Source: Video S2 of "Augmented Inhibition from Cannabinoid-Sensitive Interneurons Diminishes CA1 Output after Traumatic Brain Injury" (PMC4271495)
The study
The authors use voltage-sensitive dye imaging, field potentials and patch clamp in hippocampal slices from male C57/BL6 mice, 6–8 days after lateral fluid percussion brain injury or sham surgery, to examine CA1 network activity.

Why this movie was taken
It shows a representative slice from an injured mouse; a companion video shows a sham slice. The slice is stained with di-3-ANEPPDHQ. Warm colours mean depolarization (positive ΔF/F), blues mean hyperpolarization (negative ΔF/F); signals below the noise threshold are left uncoloured over the grey slice image. CA1 layers from the top: stratum oriens, pyramidale, radiatum, lacunosum-moleculare. Stimulating electrodes are visible at the left (radiatum) and right (lacunosum-moleculare) edges; only the left one is used, with one 100 µA, 100 µs pulse at frame 20 (40 ms). Frames are 2 ms apart, 178 ms in total, played at 15 frames per second. Each camera pixel covers 25 × 25 µm; no scale bar.

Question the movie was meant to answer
How does membrane voltage change across the CA1 layers after the stimulus, where, and when?

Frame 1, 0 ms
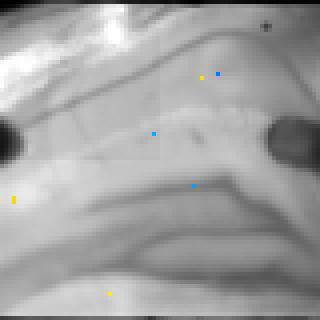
This slice holds the CA1 circuit in cross-section. Pyramidal cell bodies are packed into stratum pyramidale, probably the thin dark band arching across the upper slice. Their basal dendrites reach up into stratum oriens, and their apical dendrites run down through stratum radiatum to tufts in lacunosum-moleculare. The folded bands farther down are probably dentate gyrus.

Normally, Schaffer collateral axons from CA3 release glutamate onto the radiatum dendrites, opening mainly AMPA receptors and depolarizing them. The same axons recruit interneurons, whose GABA release follows within milliseconds and limits how long, how far and whether pyramidal cells fire. The radiatum electrode will drive these fibres at 40 ms, testing how that balance between excitation and inhibition stands about a week after injury. Di-3-ANEPPDHQ sits in all membranes, so each pixel averages the voltage of many dendrites, somata, axons and probably glia, not single cells.

At this moment, 40 ms before the pulse, the network is at baseline. Only a few isolated pixels cross threshold, in both polarities, scattered across CA1 and beyond it with no relation to layer or electrode. That pattern fits noise, so no coordinated population activity is detectable, though sparse spontaneous firing could go unseen.

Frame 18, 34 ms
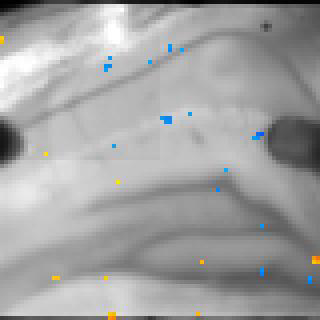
The CA1 network stays at rest up to 6 ms before the pulse, with no depolarization building in radiatum and none spreading along the pyramidal layer. Above-threshold sites come and go singly. At 34 ms more of them appear, and both signs increase together, hyperpolarizing sites only moderately outnumbering depolarizing ones. They are scattered through oriens, the inner apical layers and the dentate region, follow no layer or fibre path, and come after a nearly empty map at 28 ms. A volley of interneuron GABA release should instead hyperpolarize a connected stretch of a layer for tens of milliseconds, and a dip in overall fluorescence would push only one way, so this is probably noise widening as the baseline period ends.

The injured slice therefore shows no spontaneous synchronous discharge in this window, though 34 ms is far too short to rule out occasional ones. Resting excitability could still be altered: ΔF/F reports only changes from baseline, so a steady shift in resting potential or tonic inhibition would be invisible.

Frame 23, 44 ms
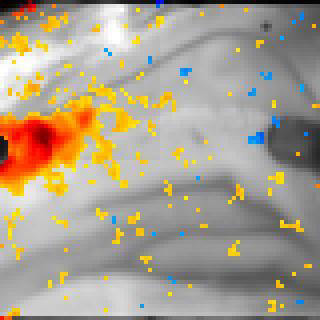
The pulse has launched a wave of depolarization along CA1 stratum radiatum, where Schaffer collaterals meet apical dendrites. A compact patch forms beside the electrode by 42 ms. By 44 ms it is stronger and reaches roughly 0.4–0.5 mm from the tip, with a sparse fringe beyond. Its leading edge gains about 0.2 mm in 2 ms, near 0.1 m/s, plausible for thin unmyelinated axons carrying spikes and releasing glutamate along their path. The core near the tip probably mixes directly stimulated axons and dendrites with AMPA-receptor EPSPs, while the advancing part is probably increasingly synaptic.

The strongest signal stays in radiatum and only brushes stratum pyramidale, so coordinated pyramidal-cell firing is not evident. No hyperpolarized band has formed, but GABA currents could already be shunting excitation unseen.

Scattered warm pixels in oriens and the dentate are too patchy to call propagation. The first warm pixels, at 38 ms, suggest temporal smoothing or a one-frame offset, not anticipatory activity.

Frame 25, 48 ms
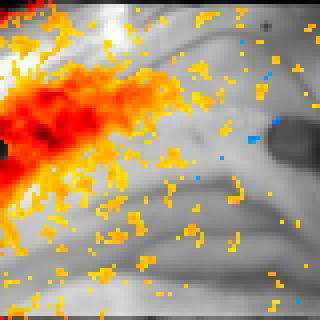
Synaptic excitation now travels along CA1 and climbs from the apical dendrites to the cell bodies. Eight milliseconds after the pulse, depolarization runs about 1 mm from the electrode, its front still gaining 0.2–0.3 mm per 2 ms as it follows the arch of the pyramidal layer. The region near the tip has stopped strengthening since 46 ms while tissue ahead keeps joining in. That fits axon spikes releasing glutamate onto successive dendrites, with EPSPs outlasting the brief direct response.

The near part has crossed stratum pyramidale since 46 ms and now fills inner oriens to about 0.15 mm beyond the cell bodies. Current spreading from apical dendrites and Schaffer collateral synapses on basal dendrites could both contribute. Some pyramidal cells and interneurons may be firing, but averaged voltage at 2 ms cannot separate EPSPs from spikes. Toward lacunosum-moleculare the response is weaker and patchy, as expected where Schaffer collaterals are few.

Weak depolarized specks also triple across the dentate region over these 4 ms, in step with CA1. Schaffer collaterals do not run there, so light scattered from CA1 is a simpler reading than synaptic spread. No hyperpolarized layer has appeared; feedforward GABA currents could still be shunting excitation, hidden beneath the EPSPs.

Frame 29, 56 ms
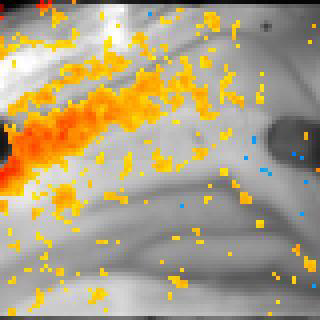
CA1 passes from spreading excitation to repolarization, and stratum pyramidale recovers first. Radiatum peaks at about 46–48 ms near the electrode, where it weakens quickly after 50 ms, and at 50–52 ms about 1 mm away; its far end still reaches about 1.3–1.4 mm by 52–54 ms before stalling. Distant dendrites receive their EPSPs later, and the advance probably fades as fewer active fibres remain.

A shallow dip between apical and basal dendrites deepens at 52–54 ms. By 56 ms a quiet strip nearly 1 mm long follows the dark cell-body band and its oriens edge, with depolarization persisting on both sides. This supports identifying that band as stratum pyramidale. The likely cause is GABA released onto somata by basket cells, which the same fibres recruit. A smaller signal from this layer, which would cross threshold sooner, or afterhyperpolarization if cells fired, could also contribute.

The strip has returned below threshold without reading as hyperpolarized, so GABA currents may be cancelling residual EPSPs. Scattered weak depolarization in the dentate region halves over the same interval, in step with CA1, as scattered light would.

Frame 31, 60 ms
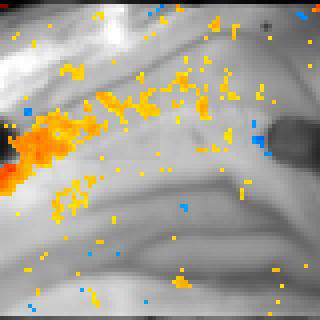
Repolarization now spreads from the cell bodies into both dendritic fields. Depolarization in stratum oriens thins at 58 ms and is nearly gone by 60 ms. The radiatum response loses its margins on the pyramidale and lacunosum-moleculare sides, leaving a core within about 0.5 mm of the electrode and a broken mid-radiatum trail beyond. EPSPs are probably decaying as AMPA receptors close and glutamate is cleared, with GABA conductances on somata and dendrites speeding the return.

Inhibition need not be stronger at the edges, because a uniform decline would cross threshold first wherever the response was weakest. The core, which is also dimming, probably lasts longest because the most fibres were recruited there. NMDA currents or glia depolarized by released potassium could prolong it.

A tiny hyperpolarized cluster appears beside stratum pyramidale near the electrode at 60 ms, too small and brief to call an IPSP. Depolarization has not re-expanded, so no recurrent discharge is evident.

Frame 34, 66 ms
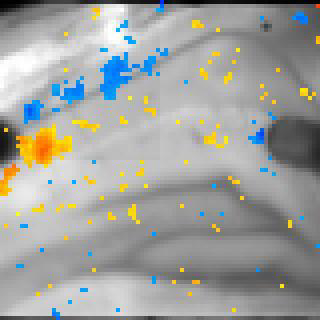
Inhibition now shows itself at the cell bodies and basal dendrites: part of CA1 passes below its resting voltage while dendrites near the electrode stay depolarized. Hyperpolarization grows beside stratum pyramidale near the electrode from 62 ms, gains patches farther along by 64 ms, and by 66 ms forms a broken strip about 1 mm long. It is deepest about 0.05–0.075 mm on the oriens side of the dark cell-body band, overlapping the strip that fell quiet first at 56 ms. The tiny cluster at 60 ms was therefore probably its first sign.

The likely cause is GABA-A current from basket cells and oriens-targeting interneurons, unmasked as EPSPs fade; this requires chloride to reverse below rest. The oriens bias fits other work: in single CA1 cells, Schaffer collateral stimulation mostly hyperpolarizes basal dendrites while apical ones show mixed responses [PMC3823620]. Afterhyperpolarization could contribute if pyramidal cells fired. GABA-B responses are usually slower, and dye drift would not be expected to follow a layer.

In radiatum the distal trail breaks up, leaving a core about 0.3 mm long whose brightest point holds while its surroundings dim, probably from dense fibre recruitment, with NMDA or glial depolarization possible. This injured slice clearly retains some inhibition.

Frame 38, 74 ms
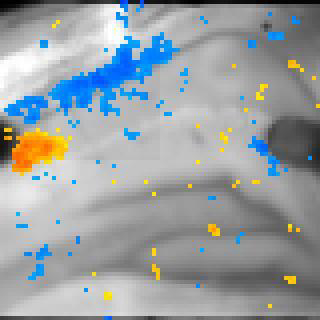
Inhibition now dominates around the CA1 cell bodies and basal dendrites. Between 66 and 74 ms the broken hyperpolarized strip fills in and deepens, becoming nearly continuous for about 1.2 mm. It is strongest in inner oriens, about 0.075 mm from the cell-body band, reaches about 0.15 mm into oriens, and from 70 ms sends patches into proximal radiatum. Its far end gains only about 0.1 mm, by joining separate patches, so this looks like GABA-A current winning wherever EPSPs have faded rather than a wave travelling along CA1. The spread onto proximal apical dendrites could reflect dendrite-targeting interneurons, or hyperpolarizing current spreading passively from the somata; afterhyperpolarization remains possible.

Most of radiatum is back below threshold, but the core beside the electrode persists, reaching about 0.25–0.3 mm beyond the tip. Its inner part falls to a minimum near 72 ms and then turns upward, while depolarization strengthens against the tip. An AMPA EPSP should only fade 34 ms after the pulse, so this turn suggests that a second, slower process is taking over: NMDA current, potassium-depolarized glia or a direct effect of stimulation. Excitation does not re-expand from this core, and no recurrent discharge appears.

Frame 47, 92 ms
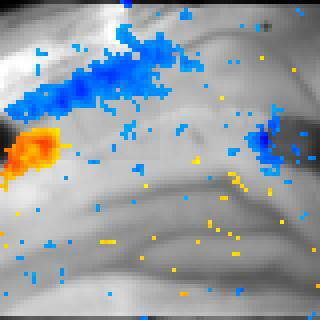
Inhibition deepens gradually around the CA1 cell bodies and basal dendrites. The gaps in the hyperpolarized band close, apart from a brief one near the electrode, and several stretches become more negative over 18 ms, far slower than the excitatory front. Beyond its 1.2 mm the band gains only small, changing patches, so this looks like local currents building or outlasting residual EPSPs rather than spreading. GABA-A current probably still dominates at 52 ms after the pulse. GABA-B potassium current could now be starting, and afterhyperpolarization remains possible; voltage alone cannot separate them.

The radiatum core keeps or slightly loses its distal reach of roughly 0.25 mm beyond the tip, but its interior strengthens from 76 ms to a peak at 86–88 ms, which argues further against a simple decaying AMPA EPSP. Slow glial depolarization by released potassium fits better, with NMDA current or stimulation damage possible.

Apparent hyperpolarization also grows against the unused electrode. It hugs that edge and touches the electrode itself, so slight movement or drift is likelier than local inhibition. The same caution applies to the rim of the core against its own electrode, less to its centre a little over 0.1 mm into tissue.

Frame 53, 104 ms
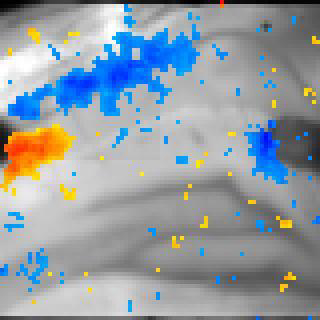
Inhibition around the cell bodies and basal dendrites reaches a plateau. The hyperpolarized band still covers stratum pyramidale and inner oriens 64 ms after the pulse, but its deepest stretches no longer grow clearly more negative. Its far end fills in by about 0.15 mm, while nearer the electrode it thins and breaks at 96–102 ms, then narrowly rejoins. Local currents there are probably starting to weaken or being offset by the depolarized core. Such persistence suits slowly decaying GABA-A current, perhaps with some GABA-B or afterhyperpolarization beneath it, which voltage alone cannot separate.

The radiatum core lengthens mainly back alongside the electrode, to roughly 0.4 mm overall, while its distal margin moves only to about 0.3 mm beyond the tip. Its inner part dips near 96 ms and then strengthens, still without launching a new wave. Slow glial depolarization by potassium remains a good guess for that inner part; the growth along the electrode could be movement.

At the unused electrode the negative crescent peaks near 98–100 ms, then weakens, while a thin positive line along a sharp dentate-side edge fades. Opposite signs along contrast edges strengthen the case for slight movement rather than local inhibition.

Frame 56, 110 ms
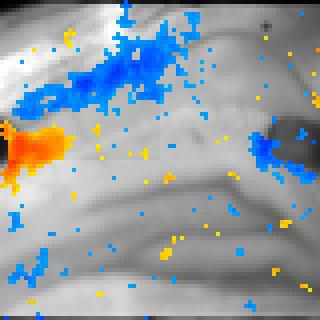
Inhibition around the cell bodies holds over most of CA1, but its electrode half begins to fail. Seventy milliseconds after the pulse, the hyperpolarized band is still continuous over stratum pyramidale and inner oriens. Its deepest stretches, however, shrink by about half in the half nearer the electrode while the far half holds, and the electrode end stays thin although it has rejoined. GABA current or afterhyperpolarization is probably decaying first there, or the neighbouring depolarized core offsets it. The extreme far end also frays slightly, drawing back by about 0.05 mm, as expected where fewer interneurons were recruited.

Hyperpolarization at the same time reaches its widest so far on the radiatum side, covering about a third of the proximal apical layer beneath the band. Slow inhibition from dendrite-targeting interneurons, or passive spread from the somata, could explain this. A GABA-B component would also fit but is not demonstrated.

The radiatum core stops growing at about 0.3 mm beyond the tip, consistent with a slow glial or NMDA depolarization levelling off, and launches no new wave. The negative signal at the unused electrode now follows its lower outline, further favouring movement over inhibition.

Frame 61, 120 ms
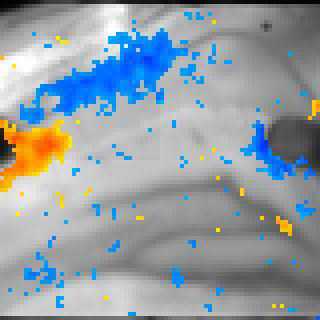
Inhibition around the cell bodies begins a slow decline, 80 ms after the pulse. The hyperpolarized band still follows stratum pyramidale and inner oriens for about 1.1 mm, but its deepest stretches become shallower, mostly after 112 ms. The strongest remainder lies in the far half. At the electrode end a gap opens at 116–118 ms and is only narrowly bridged afterward, so the weakness seen there earlier persists. Decaying GABA-A current would explain the loss, with GABA-B or afterhyperpolarization perhaps sustaining the rest; depolarization spreading from the nearby core may also offset it.

The radiatum core keeps its reach of about 0.3 mm beyond the tip but weakens against the electrode, leaving its peak about 0.13 mm into the tissue by 120 ms. That inner part is hard to blame on electrode movement, because the slice has little contrast there for a small shift to reveal. Slow glial or NMDA depolarization fits better. It launches no new wave. The negative crescent still hugs the unused electrode's outline, favouring movement there.

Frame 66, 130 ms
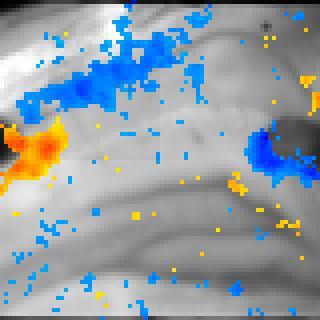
Inhibition around the cell bodies persists 90 ms after the pulse but now weakens mainly in the far half. The hyperpolarized band still spans about 1.1 mm of stratum pyramidale and inner oriens. Its far half becomes shallower while the half nearer the electrode barely changes, so from 126 ms the deepest stretch lies nearer the electrode. Nothing has been gained there: the far half has simply caught up with a decline that began earlier beside the electrode. The proximal radiatum fringe thins too, and the electrode end, rejoined broadly by 126 ms, stays only partly covered. Slowly decaying GABA-A current may suffice; GABA-B current or afterhyperpolarization could add to it.

The radiatum core keeps its reach of about 0.3 mm beyond the tip and its peak about 0.13–0.15 mm into tissue, still compatible with slow glial or NMDA depolarization, and launches no wave.

The negative crescent at the unused electrode strengthens again after 124 ms as positive signal gathers along the dark dentate-side edge. This recurrence on contrast edges favours movement over a second inhibitory response.

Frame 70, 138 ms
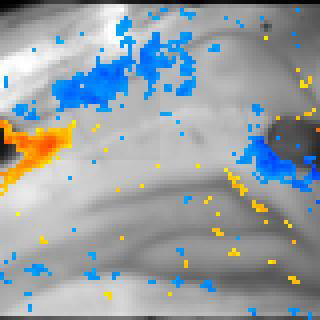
Inhibition around the cell bodies now weakens along most of CA1, 98 ms after the pulse. The hyperpolarized band is still joined at 132 ms, but by 134 ms its deepest stretches become shallower and it narrows near the electrode. It also withdraws from its outer oriens edge faster than from the cell bodies. The electrode end separates at 136 ms, and by 138 ms the rest is nearly split into a solid middle part about half a millimetre long and a ragged far part. Inhibitory or afterhyperpolarizing currents are probably decaying everywhere, crossing threshold first where they were weakest. Because the electrode end has been the thinnest part for some 40 ms, its loss fits real decay there better than chance flicker.

In radiatum, the core keeps its reach of about 0.3 mm beyond the tip and its inner peak but narrows on its lacunosum-moleculare side and dims slightly. This is too small to call recovery: in other work astrocytes depolarized by one Schaffer collateral stimulus peaked only after about 0.7 s [PMC4380507]. No rebound excitation follows as inhibition fades.

Positive signal now lines more of the dark dentate-side edge, still favouring movement there.

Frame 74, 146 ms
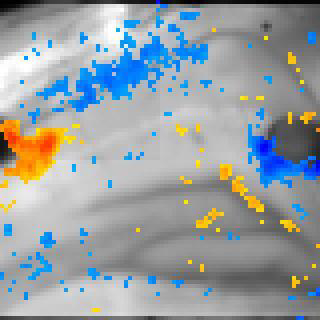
Inhibition around the cell bodies weakens further to 140 ms and then levels off, 106 ms after the pulse. The break between its middle and far parts closes by 140–142 ms, so the near-split at 138 ms was threshold flicker. The hyperpolarization grows shallower in inner oriens while holding over the cell-body band and its radiatum margin, so the profile flattens across the layers. The electrode end frays away. By 146 ms a narrower joined stretch of about 0.6–0.7 mm remains over stratum pyramidale and inner oriens, with fragments at both ends. GABA-A current alone could last this long: GABA-A currents evoked through Schaffer collaterals decayed with a time constant near 0.28 s in other work, though at 0 mV [PMC2814005]. GABA-B current or afterhyperpolarization could add to it.

The radiatum core keeps roughly 0.3 mm of reach but strengthens, both beside the tip and at its inner peak. Over the same 8 ms the positive dentate-side edge fills in, and the unused electrode's upper edge turns clearly positive by 144 ms opposite the negative crescent. Opposite signs on opposite sides of one object point to movement, which would also brighten the core's rim but hardly its interior. No excitation spreads from it.

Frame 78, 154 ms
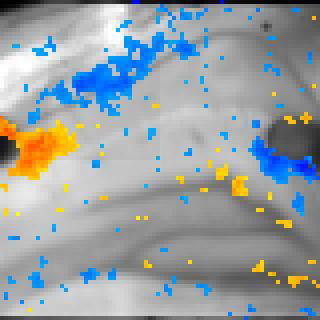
Hyperpolarization around the cell bodies persists 114 ms after the pulse instead of continuing to retreat. The fragments over stratum pyramidale and inner oriens rejoin by 148 ms, and the band deepens slightly for a few milliseconds. By 154 ms a ragged but essentially connected band again spans about 1 mm, its deepest stretch nearer the electrode. The 0.6–0.7 mm remnant at 146 ms was therefore partly threshold flicker within a slow decline. Slow GABA-A current, GABA-B current and afterhyperpolarization all remain possible; this time course does not choose among them.

The radiatum core brightens to 150 ms and then dims at both its tip-side and inner parts, while its weak distal margin gains 0.05 mm or a little less. Extracellular potassium diffuses only a few micrometres in that time, so this is not a spreading potassium front. From 152 ms the positive dentate-side edge also breaks up, and the negative crescent recedes slightly, in keeping with fluctuating movement at those edges. The inner core has not followed the crescent consistently, so movement need not explain its changes. No excitatory wave returns.

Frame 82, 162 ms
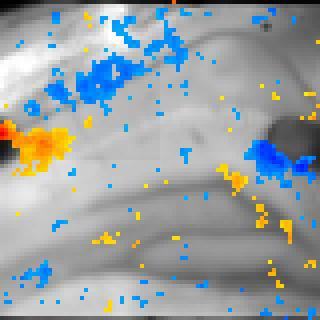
Hyperpolarization around the cell bodies resumes its slow decline, reaching 122 ms after the pulse. The band over stratum pyramidale and inner oriens is still joined along its main length at 156 ms, then thins. Its electrode-side part separates from 158 ms, and by 162 ms a solid middle stretch of about 0.5 mm remains, slightly shallower, with fragments on either side. Its edges have rejoined before, so the gaps alone prove little, but the shallower middle supports real decay of the underlying current, whether slow GABA-A, GABA-B or afterhyperpolarization.

The radiatum core keeps about 0.3 mm of reach beyond the tip, but its inner part weakens a little and its lower margin frays, while the rim against the upper side of the electrode strengthens at 158–160 ms. The crescent at the unused electrode also deepens by 162 ms, so movement probably explains the rim. The inner part's opposite course shows that a separate process holds it up. Its dip is too brief to call recovery of a slow glial depolarization. No excitation rebounds as inhibition wanes.

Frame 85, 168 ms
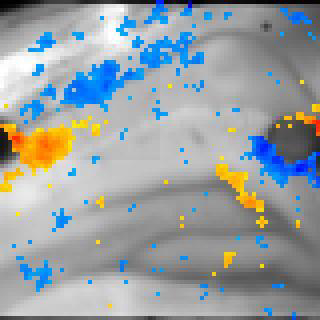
Hyperpolarization around the cell bodies still lingers 128 ms after the pulse, hovering near threshold more than falling steadily. Over stratum pyramidale and inner oriens, the middle stretch joins its neighbours to span about 0.85 mm at 164 ms, then shrinks to about 0.5 mm by 168 ms, with fragments at both ends and little loss of depth. Slow GABA-A current could still be sustaining it, with or without GABA-B current or afterhyperpolarization. Slight movement is an unlikely source, because this layer lacks the strong contrast edges that a shift would need.

The radiatum core keeps about 0.3 mm of reach beyond the tip, and its inner part strengthens again by 168 ms, as a slow glial or NMDA depolarization that had not yet peaked would allow. A few weak patches beyond it do not form a wave.

Positive signal along the unused electrode's upper edge extends while the negative crescent holds its lower edge, and the dentate-side line joins up by 164 ms. Opposite signs on opposite sides of one object are strong evidence of movement rather than local synaptic activity.

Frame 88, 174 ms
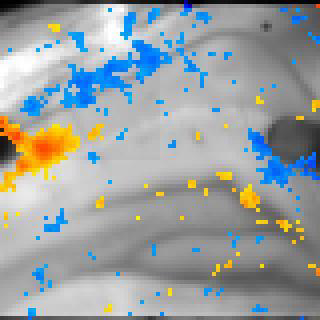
Hyperpolarization around the cell bodies outlasts the pulse by 134 ms and declines only slightly here. Over stratum pyramidale and inner oriens, the middle stretch separates from its far neighbour by 170–172 ms, then joins it by 174 ms, spanning about 0.75 mm. The older middle part is slightly shallower and the far part slightly deeper, a shift too small to call new inhibition. Slow GABA-A current, GABA-B current or afterhyperpolarization could each be holding membrane voltage near the detection threshold.

The radiatum core strengthens, especially at its peak about 0.13 mm into the tissue, and its margin gains roughly 0.05 mm. Meanwhile the paired positive and negative edges at the unused electrode weaken, and the dentate-side line breaks up by 174 ms. Movement signals fading as the core grows favours slow glial or NMDA depolarization inside the core, although local movement or stimulation damage could still contribute near the tip. No wave leaves the core, so the slice shows no late recurrent discharge.

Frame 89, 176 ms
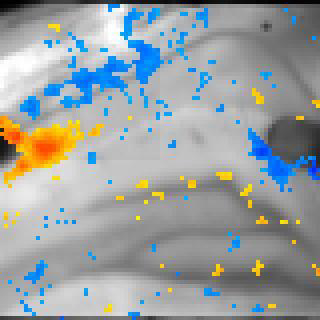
CA1 barely changes in these 2 ms and has not returned to baseline 136 ms after the pulse. Hyperpolarization over stratum pyramidale and inner oriens thins slightly and the far part separates again from the middle by a narrow gap, but similar gaps have opened and closed before, so this is not new decay. Slow GABA-A current, GABA-B current or afterhyperpolarization probably still holds these membranes just below rest; none is isolated here.

The radiatum core keeps its inner peak about 0.13 mm into the tissue and recruits nothing beyond itself. While it holds steady, the dentate-side line breaks up further and the negative crescent at the unused electrode narrows but deepens in places. Those edge signals still look like movement, whereas the core's centre better fits slow glial or NMDA depolarization, with stimulation damage possible.

One pulse thus evoked a single excitatory wave, then lasting hyperpolarization of cell bodies and basal dendrites, without recurrent discharge. Whether injury changed that balance cannot be judged from this slice alone.

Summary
CA1 balances glutamate excitation from Schaffer collaterals against GABA from interneurons driven by the same and local axons. Each pixel averages voltage over many membranes. Up to 34 ms the slice showed only noise. The 40 ms pulse launched depolarization along radiatum, about 0.1 m/s, which crossed stratum pyramidale into oriens by 46–48 ms. It peaked at about 46–48 ms near the electrode and 50–52 ms about 1 mm away, and reached 1.3–1.4 mm by 52–54 ms, probably through AMPA-receptor EPSPs. Stratum pyramidale recovered first, by 56 ms, and most of the wave had faded by 66 ms. Hyperpolarization then emerged from 60–66 ms, strongest in inner oriens just above the cell bodies, spanned about 1.2 mm by 74 ms, was deepest at about 92–108 ms, and declined unevenly, first beside the electrode, but remained at 176 ms. GABA-A current probably began it and may suffice to sustain it; GABA-B current or afterhyperpolarization may add. A depolarized core reaching about 0.3 mm beyond the electrode fell to a minimum near 72 ms, then strengthened again. No recurrent discharge appeared.

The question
The movie answers this clearly for the main sequence, partly for its later phases. Depolarization starts in radiatum beside the stimulated electrode (40–44 ms), travels along CA1 and reaches the cell bodies and oriens (46–48 ms). It retreats first from stratum pyramidale (56 ms), leaving a radiatum core (60–66 ms). Hyperpolarization then follows stratum pyramidale and inner oriens (66–130 ms), with a fringe in proximal radiatum, and fragments without vanishing (138–176 ms). Lacunosum-moleculare responds weakly and patchily. A small rigid shift can explain the direction of the negative signal at the unused electrode and much of the rim at the used one, but almost none of the hyperpolarized band or the inner core. Recovery lies beyond the recording.

The companion sham slice shows the same order of events, including a core that regrows. Its hyperpolarization peaks near 80 ms and is mostly gone by 176 ms, whereas here it peaks later and lasts longer. With one slice of each kind, that is a difference to test, not an injury effect, and voltage alone does not identify the currents.

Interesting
First, the radiatum core outlasts the wave and strengthens again from about 74 ms. Astrocytes are good candidates: one Schaffer collateral stimulus depolarized them with a rise of about 40 ms and a peak near 0.7 s [PMC4380507], and glutamate uptake contributes to dye signals in slices [PMC4455916]. NMDA current could also contribute. I am moderately confident that it is not a simple AMPA EPSP, less so of its source, since stimulation damage may contribute and movement affects its rim. A similar sham core argues against an injury-specific cause. Glutamate-receptor and transporter blockers, astrocyte recordings, potassium electrodes and TTX would test this.

Second, hyperpolarization persists at least 136 ms after the pulse. Its layer pattern makes inhibition likely, and its bias toward oriens fits the mainly hyperpolarizing responses of basal dendrites to Schaffer collateral stimulation [PMC3823620]. Schaffer-evoked GABA-A currents can decay over about 0.28 s, measured at 0 mV [PMC2814005], so duration alone does not call for GABA-B. Gabazine should remove a GABA-A part and CGP 55845 a GABA-B part; pyramidal-cell recordings would reveal afterhyperpolarization. Longer recordings with unstimulated trials would show recovery and drift.

Third, stratum pyramidale falls quiet by 56 ms while depolarization persists on both sides, and hyperpolarization first appears along the same strip. Basket-cell inhibition of somata is plausible, with moderate confidence, but weak dye signal there could mimic the early gap. Paired somatic and dendritic recordings with gabazine, compared in sham slices, would distinguish these.

